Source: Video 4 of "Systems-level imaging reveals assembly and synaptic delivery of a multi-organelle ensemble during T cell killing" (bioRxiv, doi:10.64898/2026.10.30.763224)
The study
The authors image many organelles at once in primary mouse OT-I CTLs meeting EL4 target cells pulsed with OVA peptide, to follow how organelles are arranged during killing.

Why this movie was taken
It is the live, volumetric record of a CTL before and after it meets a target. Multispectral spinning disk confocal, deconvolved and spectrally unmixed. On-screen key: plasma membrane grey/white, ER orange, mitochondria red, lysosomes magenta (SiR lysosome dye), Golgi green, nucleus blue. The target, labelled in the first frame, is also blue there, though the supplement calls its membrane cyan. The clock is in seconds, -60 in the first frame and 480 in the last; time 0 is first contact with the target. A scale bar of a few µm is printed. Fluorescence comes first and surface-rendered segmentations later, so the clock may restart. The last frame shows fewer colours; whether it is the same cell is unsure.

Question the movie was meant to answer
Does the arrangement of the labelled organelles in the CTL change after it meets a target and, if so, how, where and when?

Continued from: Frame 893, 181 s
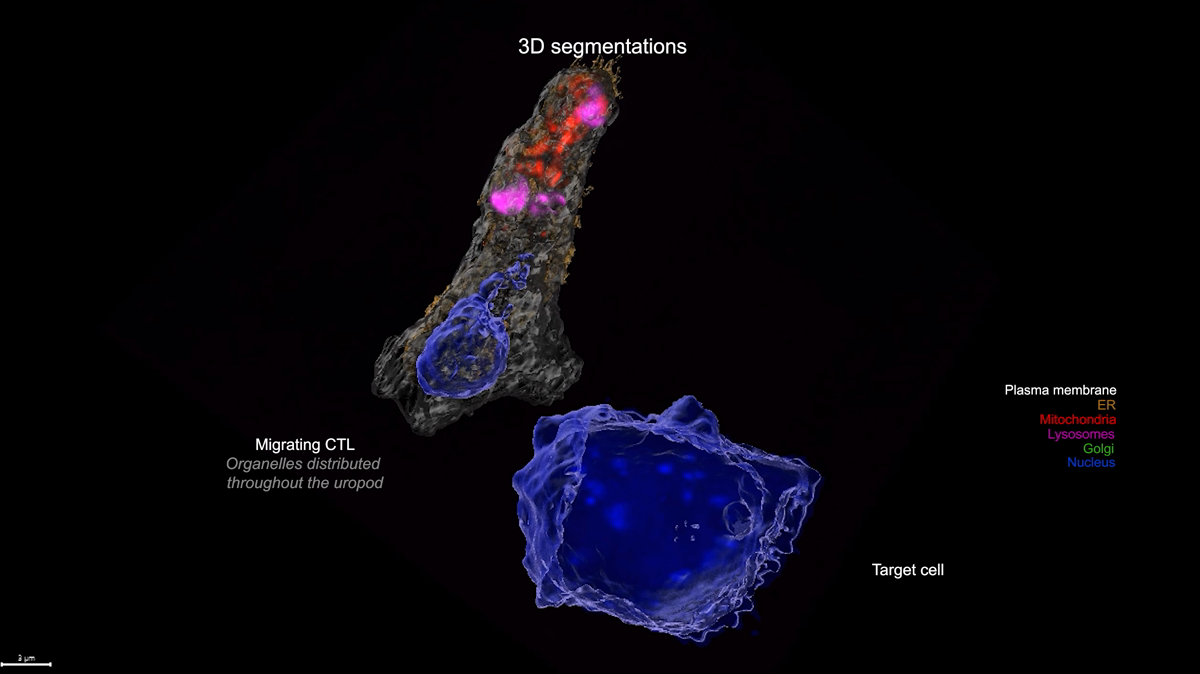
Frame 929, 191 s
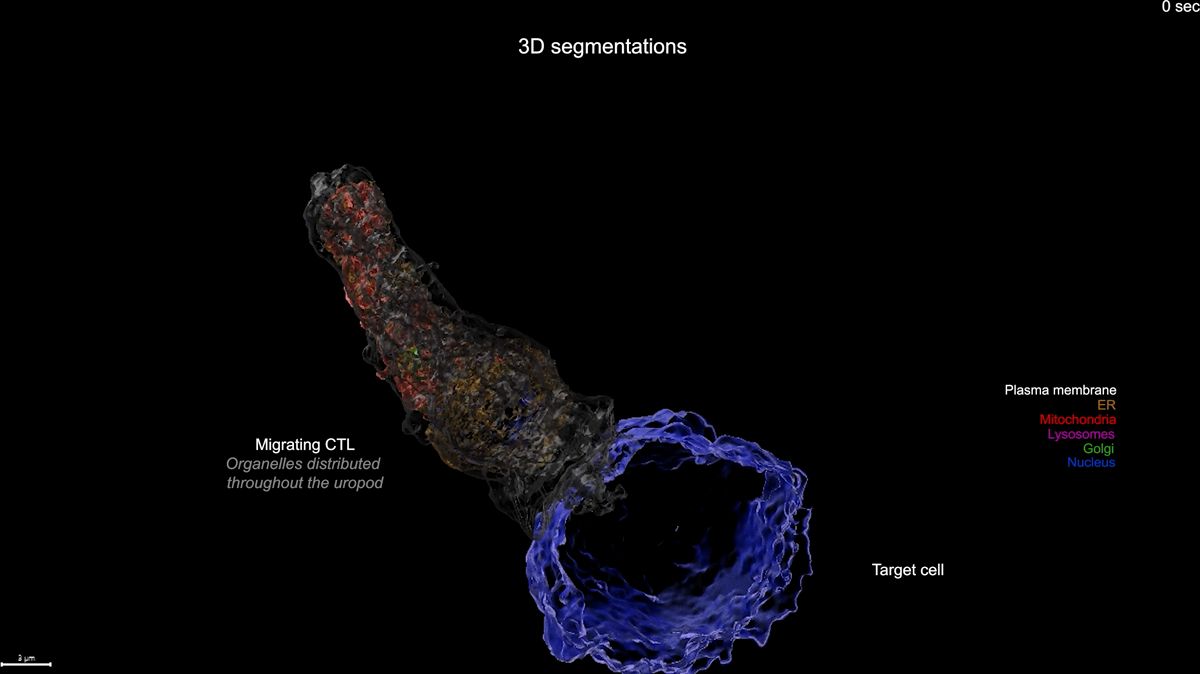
The CTL has just made first contact, and only its plasma membrane has engaged so far. The clock reads 0 s, and the surface model repeats the first-contact arrangement already seen in fluorescence. The organelle-poor front has crossed the gap and meets the target, with membrane folds overlapping its edge. Actin polymerisation probably drives these folds, with integrins and receptors starting to grip. They may indent the target, but its hollow, open outline looks like a cut-away, so it does not show penetration or damage.

Inside, the migratory order is unchanged: ER encloses the nucleus, a trace of Golgi lies behind it, and mitochondria line the still-extended uropod. Lysosomes cannot be judged in this rendering. No ER is evident in the contact zone, which agrees with the thin ER rim in fluorescence at 0 s, so the projections at 60 s probably formed after contact, although segmentation could miss thin strands.

The long axis already points into the target, as in the fluorescence at 0 s, so crawling may have aligned the cell before sustained receptor signalling.

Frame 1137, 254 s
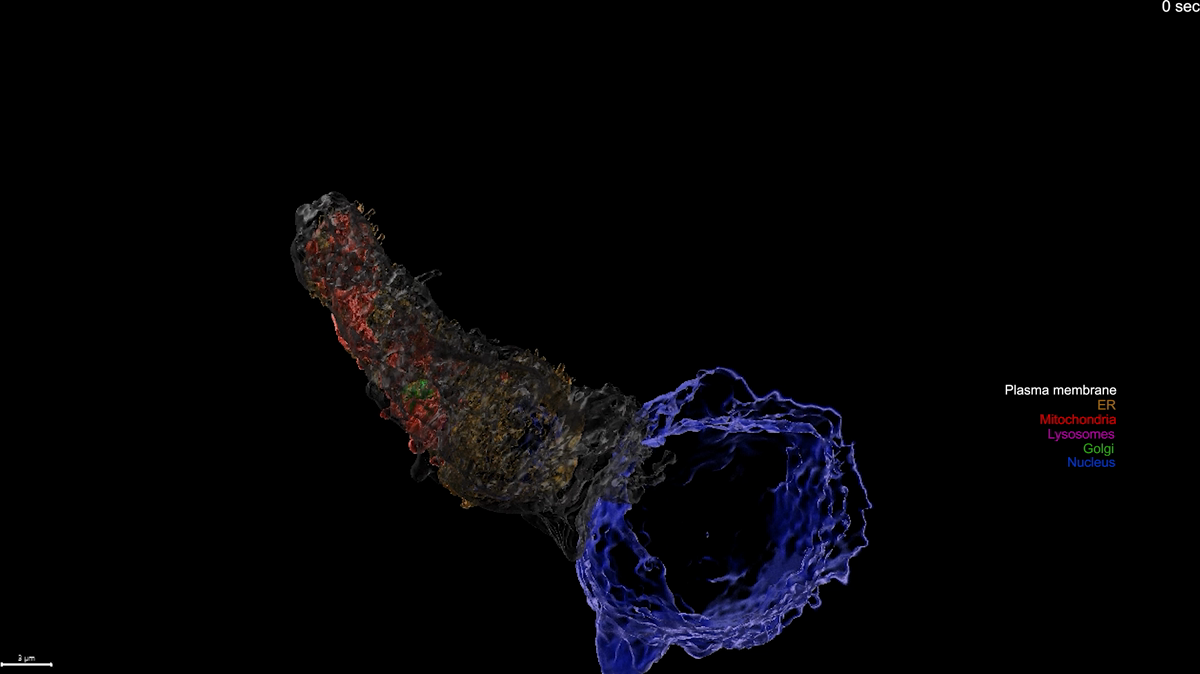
The CTL stays at first contact, with the clock at 0 s: its organelle layers are digitally removed and restored, so nothing moved or was lost. This gives the clearest view of its starting arrangement. ER encloses the nucleus and extends along the uropod, but its front stops short of the target, leaving an organelle-poor zone of folded membrane. That strengthens the case that the ER projections at 60 s form after contact.

A branched mitochondrial network fills the uropod and partly surrounds a compact Golgi behind the nucleus. The mitochondrial pocket seen around the Golgi at 540 s may therefore be partly inherited from migration and carried forward, probably through shared microtubule links to the unlabelled centrosome.

One lysosome body lies between Golgi and nucleus, another far back in the uropod; each may represent several merged granules. This matches the fluorescence at 0 s, so the nuclear-side group holds its place before any lasting receptor signal. The larger forward journey remains for the uropod-tip group.

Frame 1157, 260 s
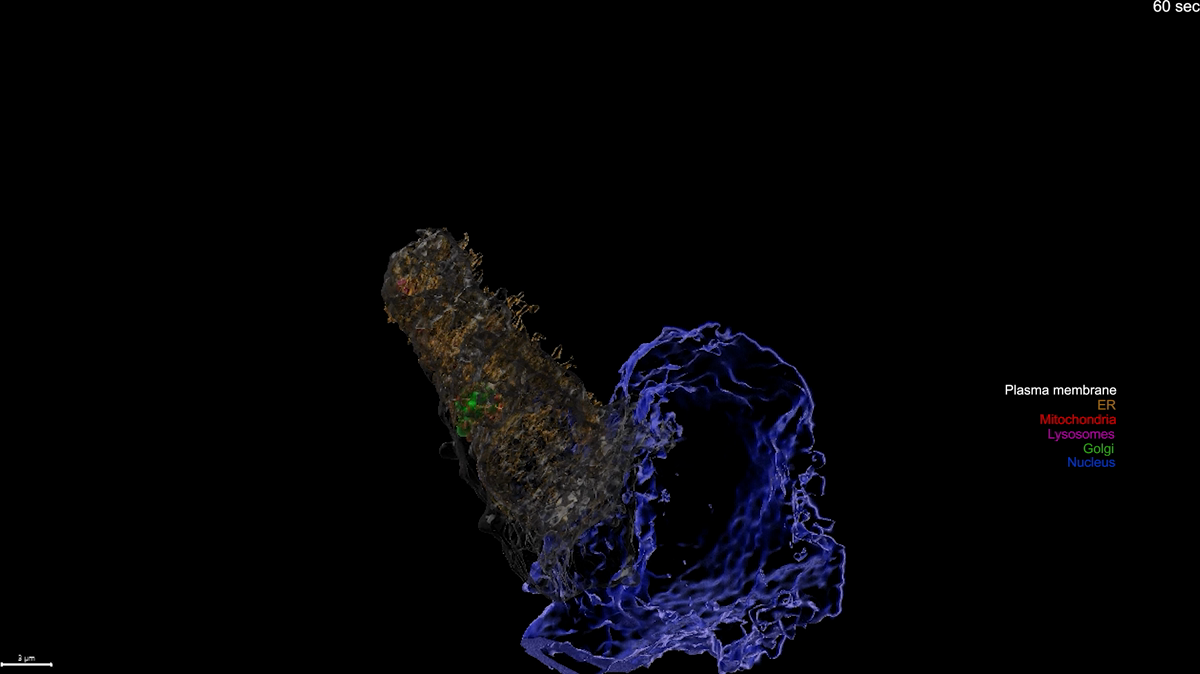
Within a minute of contact, the CTL has widened its grip on the target while its Golgi stays behind. At 60 s, the membrane front spreads along more of the target's edge, and its folds interleave with target membrane. Actin-driven spreading, reinforced by integrin binding, probably enlarged the contact. The target also seems to wrap partly around the front, but a changed view and cut-away could contribute.

The cell looks slightly shorter and thicker but keeps its uropod, with a small lysosome or mitochondrial spot near the tip. The Golgi remains on the flank behind the nucleus, appearing larger, perhaps only because more of it is exposed. ER now covers the uropod, so the mitochondria are probably hidden beneath it rather than lost.

No ER finger is distinct in the contact zone, where membrane overlies the nuclear front. This rendering therefore neither confirms nor refutes the projections seen in fluorescence at 60 s, but it supports surface spreading before Golgi repolarisation.

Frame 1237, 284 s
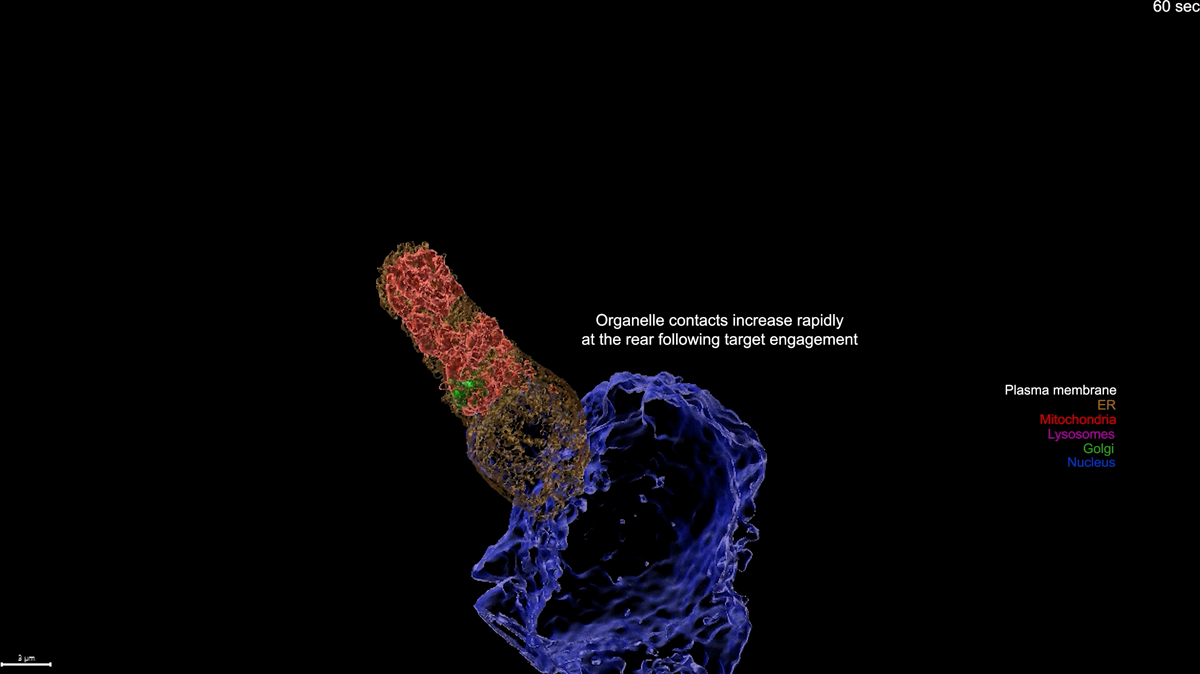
One minute after contact, the CTL still keeps its mitochondria and Golgi crowded behind the nucleus. The clock stays at 60 s while plasma membrane and then overlying ER are removed from the display, so nothing has moved. Mitochondria fill the uropod as a dense network, confirming that ER had hidden them. They form a group toward the tip and another around the Golgi, with ER showing between and around them.

The authors' caption says organelle contacts increase rapidly at the rear. The packing fits that, but one volume cannot show an increase, and light microscopy shows proximity rather than true membrane contact. Early uropod contraction could press organelles together; in other cells, ER–mitochondria contacts pass calcium and lipids, which might support signalling here.

At the front, ER forms a rounded cage around the nucleus without distinct fingers, even with plasma membrane removed. Fluorescence at the same clock time did show short ER projections there, so this surface model probably drops thin, weak strands, and its smooth front does not count against them. Lysosomes are not discernible.

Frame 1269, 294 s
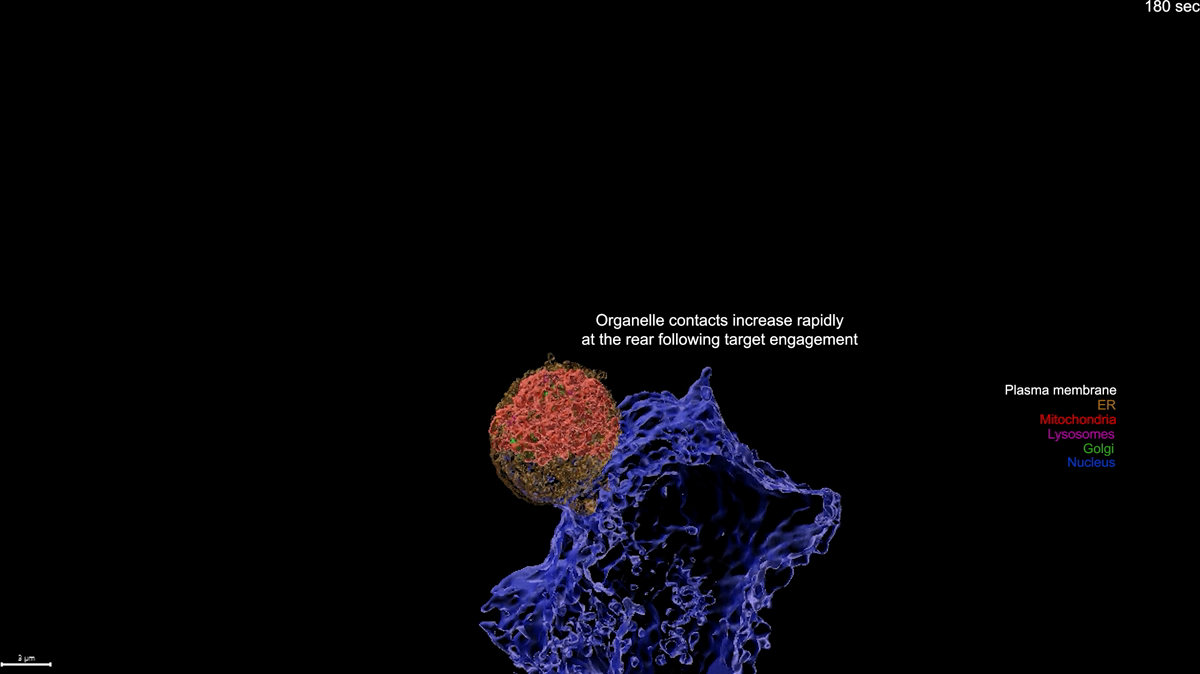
Between 60 and 180 s, the CTL pulls in its uropod and packs the contents behind the nucleus. The nuclear end stays at the target while the tail shortens and thickens at 120 s, then merges into a sphere about half the original length by 180 s. This widening supports real contraction, although tilt may add to it. Actomyosin probably drives the retraction as crawling stops; other CTLs also draw the uropod into the cell body after meeting a target (PMC4448150).

The mitochondrial column becomes a dense rear cap. The Golgi is a broader band beside the nucleus at 120 s, but only specks show through the mitochondria at 180 s, so it is probably buried rather than dispersed. Crowding could raise organelle contacts, as the caption states, before directed transport begins; shape change alone might suffice.

A small ER tuft appears at the synaptic edge at 120 s and a distinct knob at 180 s, so the surface model now agrees with the fluorescence that ER projects toward the target. The target's changing cut edge is not evidence of damage.

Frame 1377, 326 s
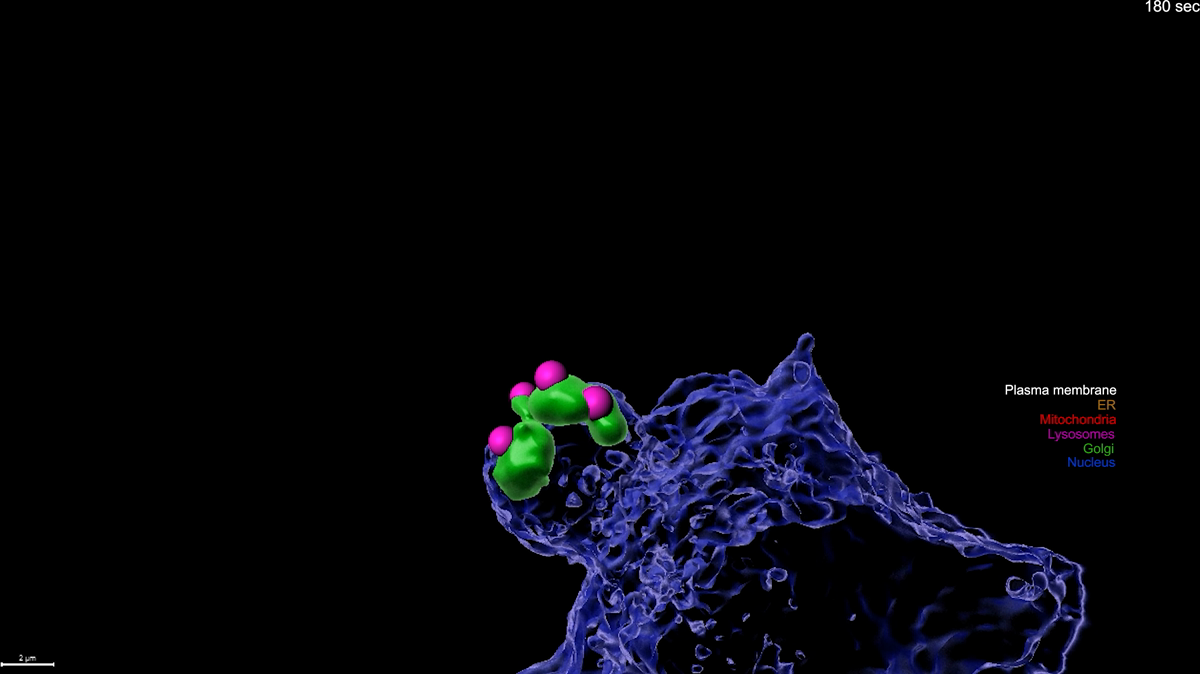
The CTL has gathered its Golgi and lysosomes into one assembly on the side away from the target, so the secretory machinery is collected but not yet delivered. The clock stays at 180 s while ER and then mitochondria are removed from the display, so neither is lost and the enlargement is only a closer view.

Beneath the mitochondrial mesh, the Golgi forms a bent ribbon of joined lobes, confirming that it was buried rather than dispersed. Four lysosome bodies sit along its outer, rear-facing side. None remains far behind, so the uropod-tip group has probably joined the Golgi, by tail retraction, dynein-driven transport toward the unlabelled centrosome, or both. The timing fits other CTLs, where granules cluster around the moving centrosome within 2.5 min (PMC4448150); in NK cells the Golgi can then tether them (PMC11844255). The lysosomes' smooth spheres are models, so their size and apparent touching are not reliable evidence of fusion or membrane contact.

A cup-like shell lies on the target side of the Golgi. It fills the space the ER cage enclosed, and fluorescence at the same clock time has the nucleus there, so it is probably the nucleus still blocking the route to the synapse, although it shares a display label with the target.

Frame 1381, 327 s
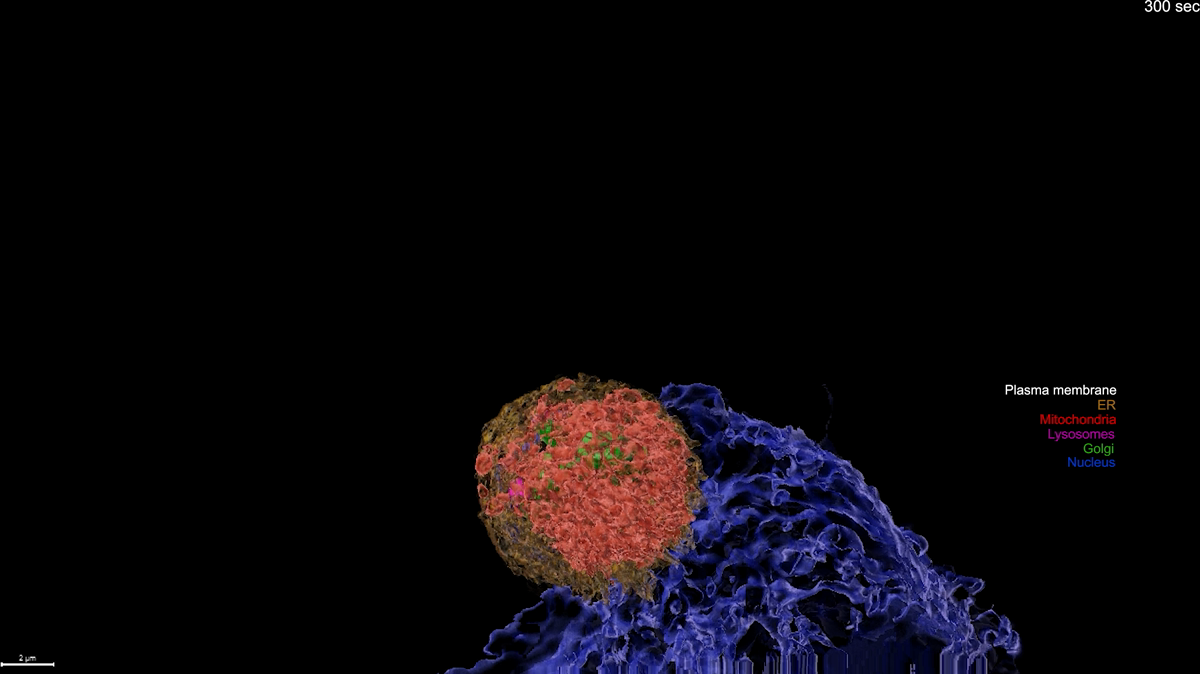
In the next volume the CTL is caught partway through swapping its organelle order, with mitochondria now alongside the target as well as behind. At 180 s they formed a rear cap; now a dense mitochondrial sheet spans much of the rounded cell and reaches the target-facing edge, where only a thin ER rim separates it from the contact. The Golgi shows as specks through this sheet, running from one rear flank to the cell's centre, so it is probably embedded rather than fragmented. Joint movement fits shared microtubule links being reeled in with the unlabelled centrosome, but a changed viewing angle could mimic part of it.

The clock reads 300 s, yet the spread Golgi and the target's outline resemble the fluorescence clocked 240 s, where the Golgi still lay across the nucleus, rather than that clocked 300 s, where it was compact near the target. The two renderings' clocks probably disagree by one interval, so this is best read as the moment just before Golgi arrival.

The one visible lysosome patch remains on the side away from the target, beside scraps that may be nucleus. Lysosomes may therefore lag the Golgi, although others could be buried. The target's fuller outline reflects a different cut-away; no killing is shown.

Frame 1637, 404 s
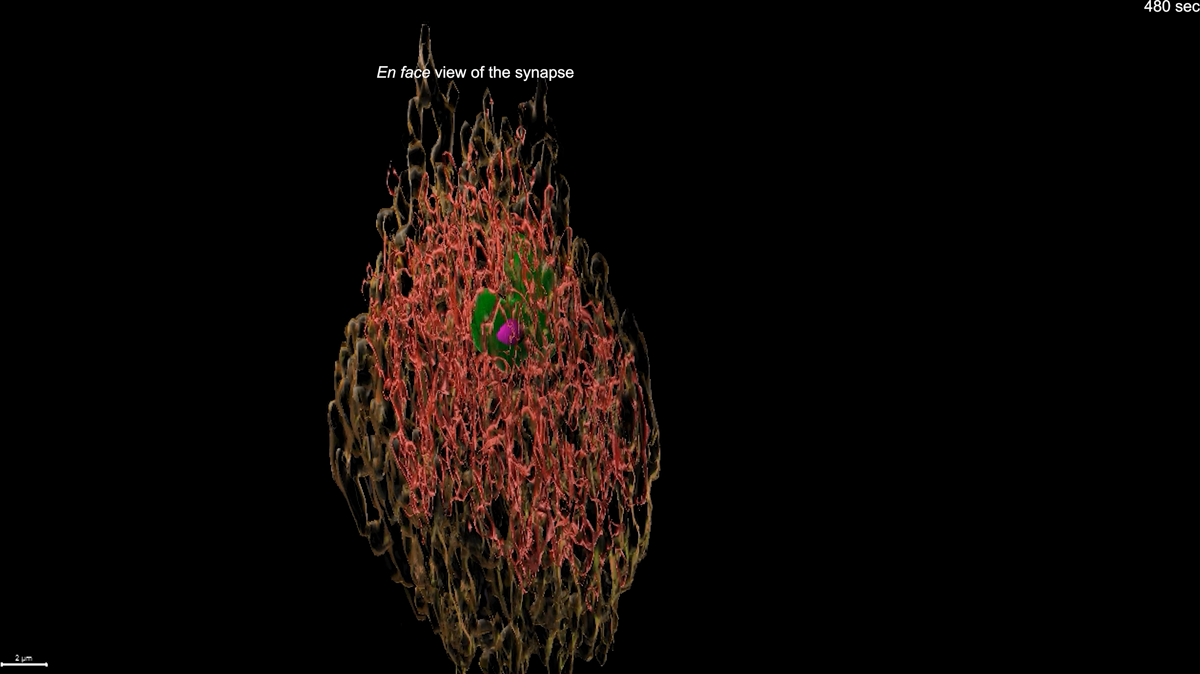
By 480 s the CTL has brought its mitochondria and Golgi to the synapse and left the nucleus at the rear. Brief volumes clocked 360 and 420 s already show this order: by 360 s the Golgi is a compact patch within the mitochondria near the target, with lysosomes beside the nucleus behind them. The swap therefore ends between the volumes clocked 300 and 360 s in this rendering, and later ones mainly hold it. Mitochondria form a dense block against the target, with the Golgi embedded in it. With ER briefly removed from the display, the nucleus is exposed on the far side. This fits cortical dynein reeling in the unlabelled centrosome and its linked organelles.

Lysosomes seem to divide. Two bodies remain beside the nucleus from 360 s on, supporting the lagging group I suggested at 146 s. A digital cut then removes the rear of the cell and reveals another lysosome by the Golgi. Seen from the target's side, with the target also removed, it probably sits within a Golgi cup, in an opening of the mitochondrial mesh. ER extends beyond the mitochondria at the periphery. Such an opening could let granules reach the membrane, but no release is shown. The strands' parallel stretching probably reflects poor axial resolution, not organelle alignment.

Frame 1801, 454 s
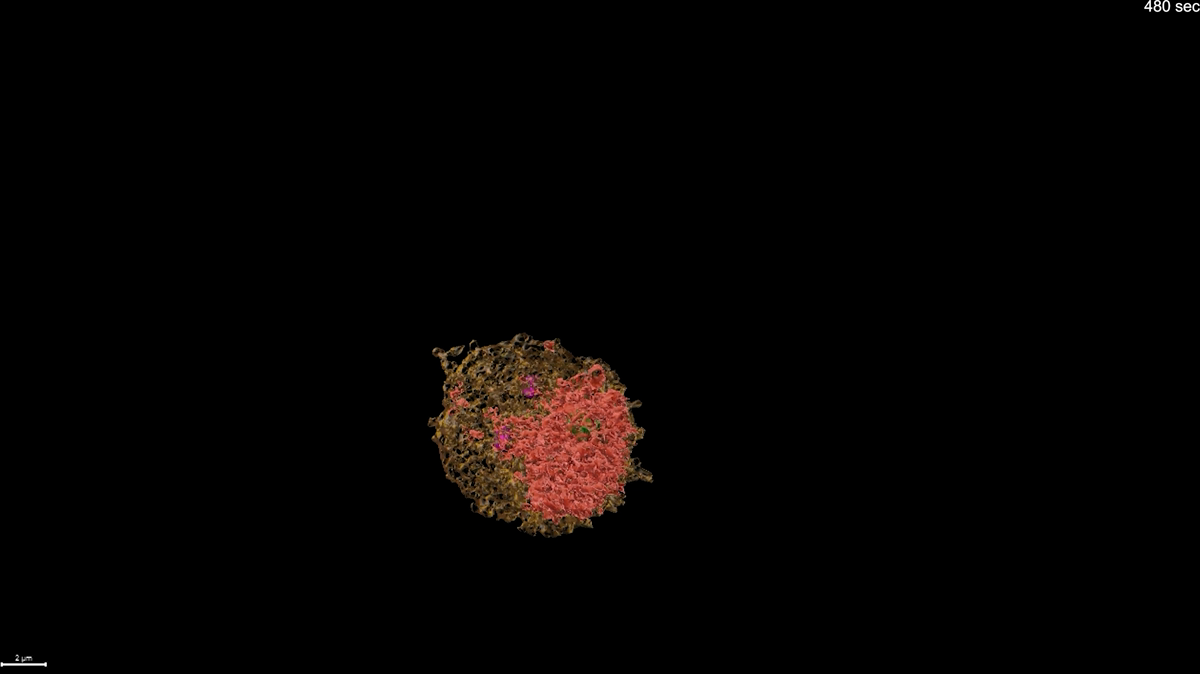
The CTL's polarised state is unchanged: the clock stays at 480 s while the volume turns from the synaptic face back to a side view, so the apparent shrinking is neither contraction nor death. The strands that looked stretched from the synapse now form a rounded, finely looped mesh, which supports my reading that the stretching came from poor axial resolution.

From this side, the cell divides into two domains. Mitochondria pack the synaptic half, with Golgi showing through small gaps, while an ER cage fills the rear, probably enclosing the hidden nucleus; only a few mitochondria remain there. Two lysosome groups lie near the boundary, so these are lagging behind the Golgi but are not at the far rear. The one in the Golgi cup is not visible, probably hidden by mitochondria.

Short ER knobs protrude on the synaptic side but also at the rear, so at this late stage such projections alone are weak evidence of directed ER growth toward the target.

